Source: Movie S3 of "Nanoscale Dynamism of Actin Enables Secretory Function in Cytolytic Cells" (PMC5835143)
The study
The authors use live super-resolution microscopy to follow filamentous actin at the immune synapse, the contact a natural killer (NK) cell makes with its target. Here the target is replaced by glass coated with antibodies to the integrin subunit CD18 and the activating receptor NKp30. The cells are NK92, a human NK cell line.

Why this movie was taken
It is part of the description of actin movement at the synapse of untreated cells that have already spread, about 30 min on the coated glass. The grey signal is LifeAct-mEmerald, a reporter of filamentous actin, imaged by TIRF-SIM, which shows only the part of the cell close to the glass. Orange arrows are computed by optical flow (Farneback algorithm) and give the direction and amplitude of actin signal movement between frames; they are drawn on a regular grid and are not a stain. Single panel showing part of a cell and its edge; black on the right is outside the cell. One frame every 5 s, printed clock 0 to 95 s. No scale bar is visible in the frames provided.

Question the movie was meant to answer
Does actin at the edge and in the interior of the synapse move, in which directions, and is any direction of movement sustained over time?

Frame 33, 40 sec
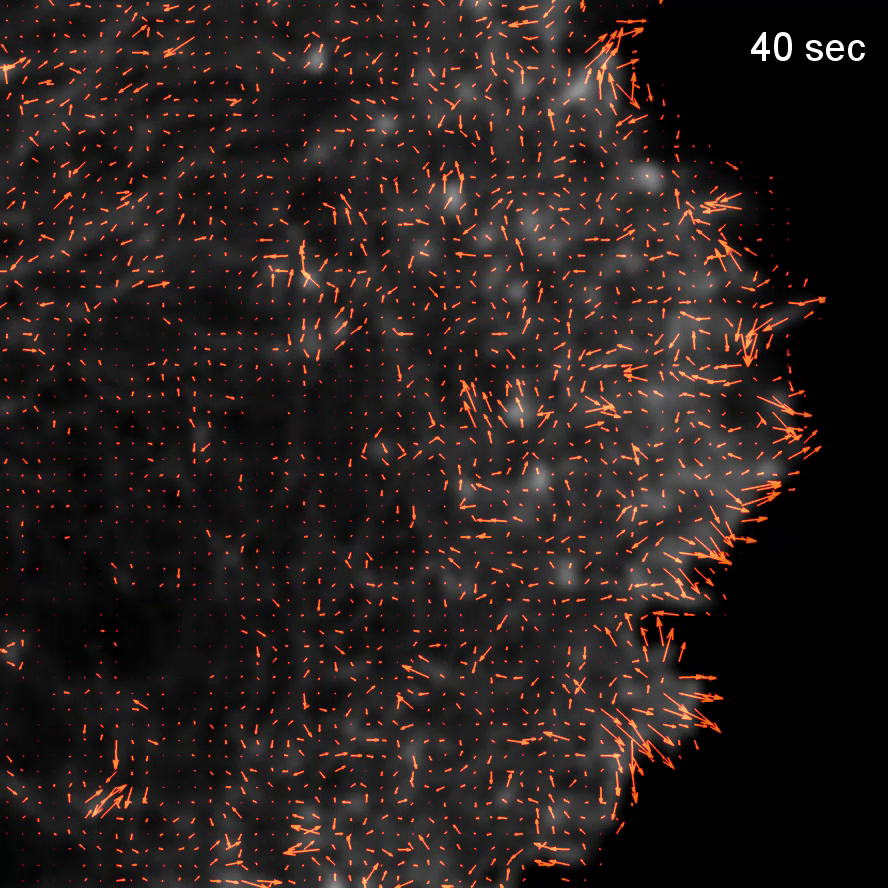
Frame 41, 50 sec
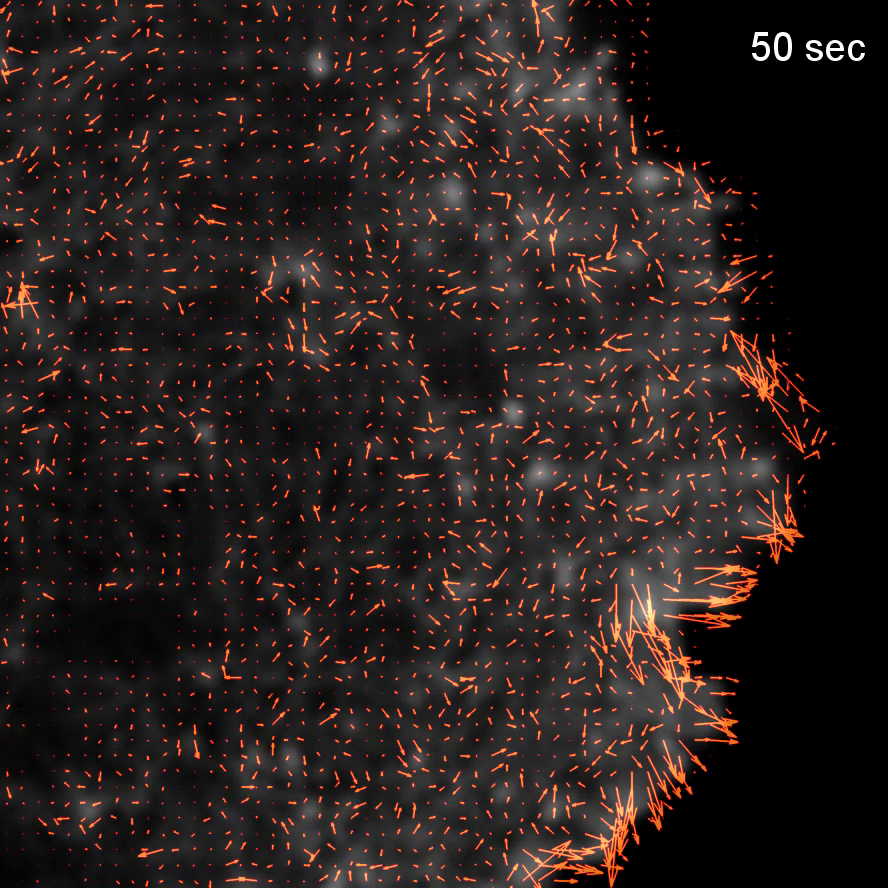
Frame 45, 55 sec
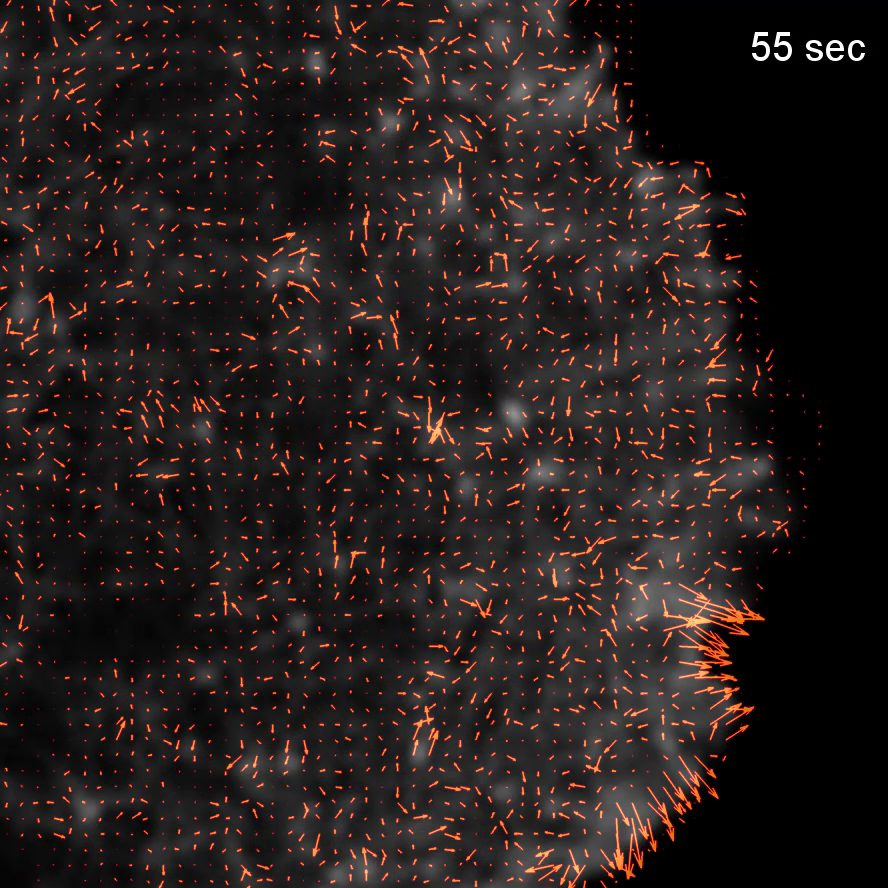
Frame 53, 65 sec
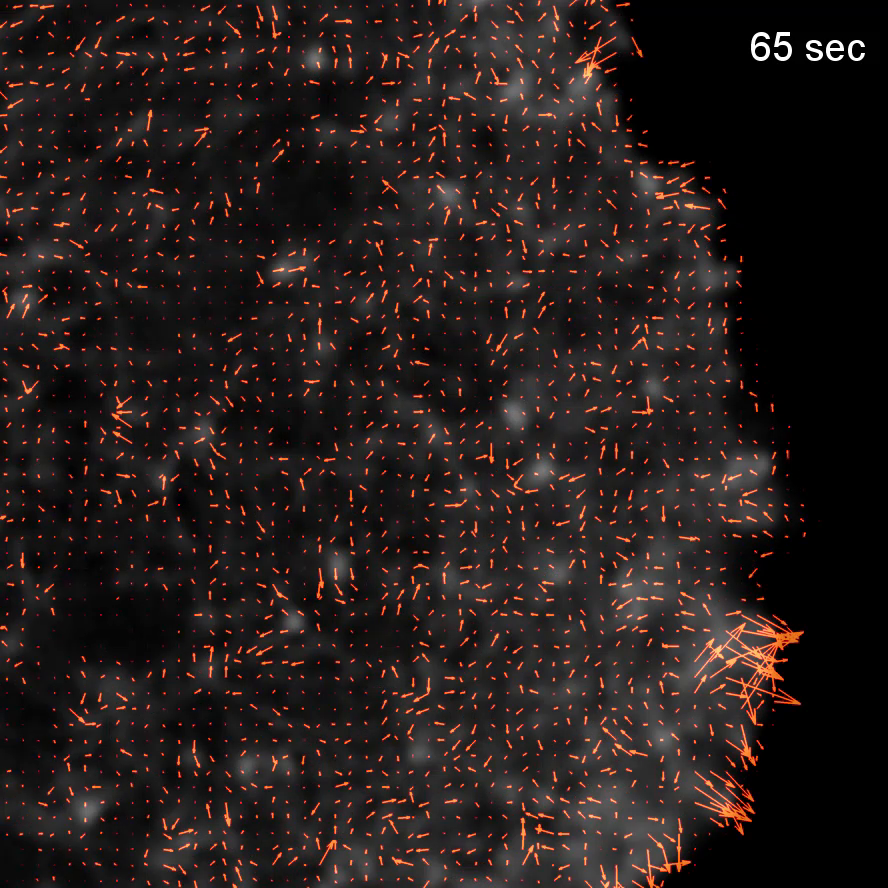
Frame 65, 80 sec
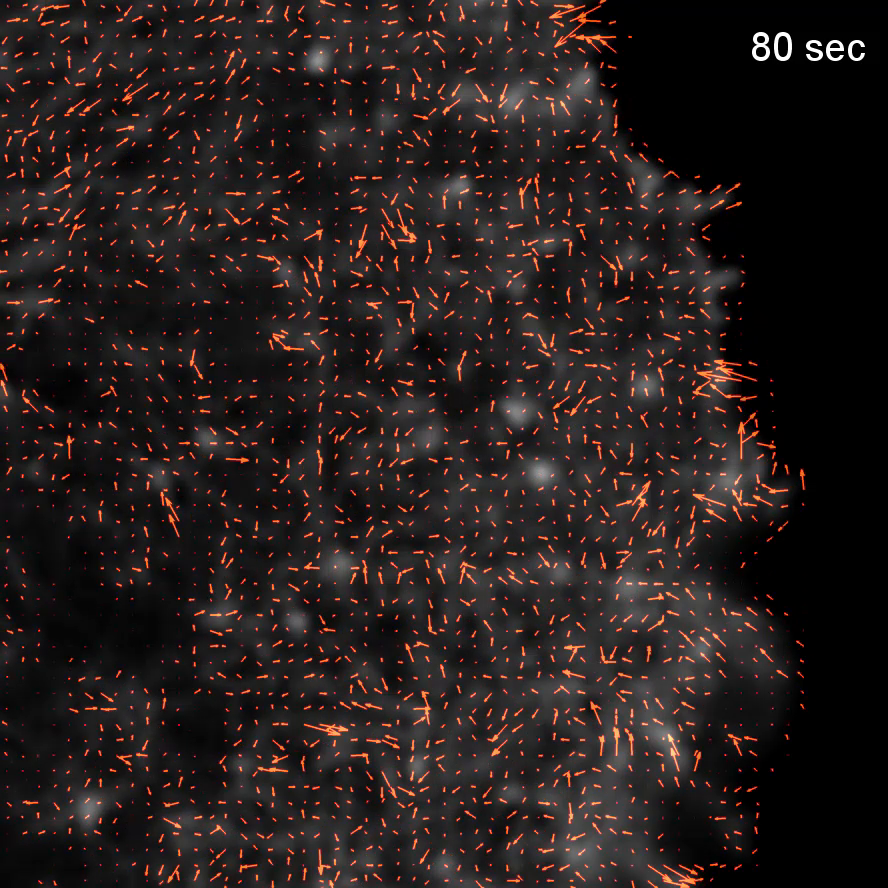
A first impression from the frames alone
Fronts are lost from behind: a dark gap opens and strands a thin outer actin band. Seen: twice, a dim gap forms behind the leading actin band while the band stays farther out. The band then fades instead of being drawn smoothly inward: the upper front is gone by 50 s and the lobe's outer front by about 95 s. Established: simple retrograde flow would carry actin inward through the region behind the edge. Inference: the front may be cut off by local disassembly behind it, or the membrane may arch off the glass while its tip stays attached and then peel away. A repeated form of failure suggests a shared mechanism, possibly adhesions missing from the new sheet.

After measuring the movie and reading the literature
Killer-cell edge flaps dim behind before vanishing
In one spread natural killer cell, two places on newly pushed-out edge flaps dimmed behind a thin outer strip of actin, which vanished within 5 to 15 seconds, most simply because the flap came off the glass as in ordinary ruffling, although this was not tested.

A spread NK92 cell repeatedly pushes out small actin-rich flaps. How do they end? The first reader saw a dark gap open behind the leading actin, leaving an outer strip that faded rather than being drawn in.

What decides the cause cannot be tested here: there is no membrane, height or adhesion signal. The one proxy I had, edge blur, did not support lifting. The sequence was also absent by eye in two of two other untreated cells, followed every 5 s for 115 s, although those cells had spiky edges and few sheets. What remains is two of three sites in one cell.

The main movie holds 20 images overlaid with arrows. Movie S6 shows the same cell without arrows (match 0.93), and I measured there. At the upper flap, strip and interior are separated by a dip at 40 and 45 s (interior 189 and 187, dip 80 and 83, strip 106 and 125). The strip fades to 70 at 50 s and is gone by 55 s, having moved inward only 0.17 um. The lowest part of the lobe behaves similarly (179/41/87, then 187/34/59) before its edge drops back 1.1 um in 5 s. The main lobe does not: it becomes a dim plateau almost without a rim (177/50/52 at 85 s), partly brightens by 90 s, and its edge retracts from 1.95 to 0.64 um between 75 and 110 s. That part of the claim fails.

My best guess, about even odds, is a weakly attached flap lifting off the glass and pulling back, as in ruffling. Blurred bodies beyond the edge elsewhere on this cell, the sudden loss at the lower site, and the authors' own warning that uneven membrane height produces false actin-poor areas fit this. Local actin disassembly under a flat membrane is a serious rival, and an oblique spike across an embayment could mimic the strip. The gap lines through the lobe were chosen after seeing it, and an automatic scan was too unspecific to count events.

The paper reports brief outward bursts without lasting inward flow; Figure S3E prints the 40 and 80 s frames and Figure 4A shows the same cell, but the ending of the flaps is not remarked upon in what I read. Ruffling from poor adhesion, and transient lamellipodia that collapse, are established in other cells. This is a small, single-cell example of a known behaviour.

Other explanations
1) Local actin disassembly or failed renewal behind a rim with membrane flat (about 30%). For: edges no blurrier than control; upper strip stays nearly in place as it dims. Against: the abrupt 1.1 um loss at the lower site and blurred bodies elsewhere (weak). LifeAct TIRF alone cannot separate it from lifting. 2) Chance geometry: an oblique spike or filopodium bridging an embayment looks like a strip over a gap (about 17%). For: strip oblique at the upper site, bar-like at the lower, missed by a parallel cut 17 px away; other cells have many spikes. Against: both form from a previously filled bright sheet. 3) Reconstruction, display or overlay artefact (about 3%): overlay excluded. 4) Plain edge retraction explains the main lobe front well, but not the upper strip, which moved inward only 0.17 um in 10 s before loss.

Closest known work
Nearest opened: PMC11507850 (review of membrane ruffles; passages read). It cites Borm et al. 2005 that ruffles result from inefficient integrin-ligand interaction and lamellipodial adhesion, and that long, less branched lamellipodia tend to lift backwards. Same: proposed mechanism. Differs: not NK synapse, no gap-first sequence in the passages read. PMC3914813 (Formation of transient lamellipodia; passages read): model in which lamellipodia form and collapse with actin arcs parallel to the edge within about 1 um; same theme, but epithelial cells and cycles of about 10 min. PMC5835143 (source, opened): same movie, brief outward bursts, no sustained retrograde flow; no description of how fronts end found. PMC9367451 (NK actin retrograde flow; keyword query only, no match). Search hits not opened: PMC7407199, PMC4167701, PMC3172219, PMC3172191. Left as new: only the time-resolved sight of two such losses at the edge of a mature NK synapse, not found in the searches made.

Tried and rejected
Perimeter scan for dim pockets gave 344 hits, mostly mesh holes and gaps between spikes; too unspecific to count events. Edge blur as a height proxy did not separate gap edges from control: against lifting, or insensitive. Oblique lobe and lower profiles showed no consistent gap and were replaced, after seeing the stills, by horizontal cuts through the gap; so those two lines were chosen post hoc. Horizontal cut y=480 missed the upper strip. The search for the sequence in independent cells was by eye and negative in 2 of 2. Overlay artefact rejected. Uniform bleaching rejected as the cause because dimming is local.

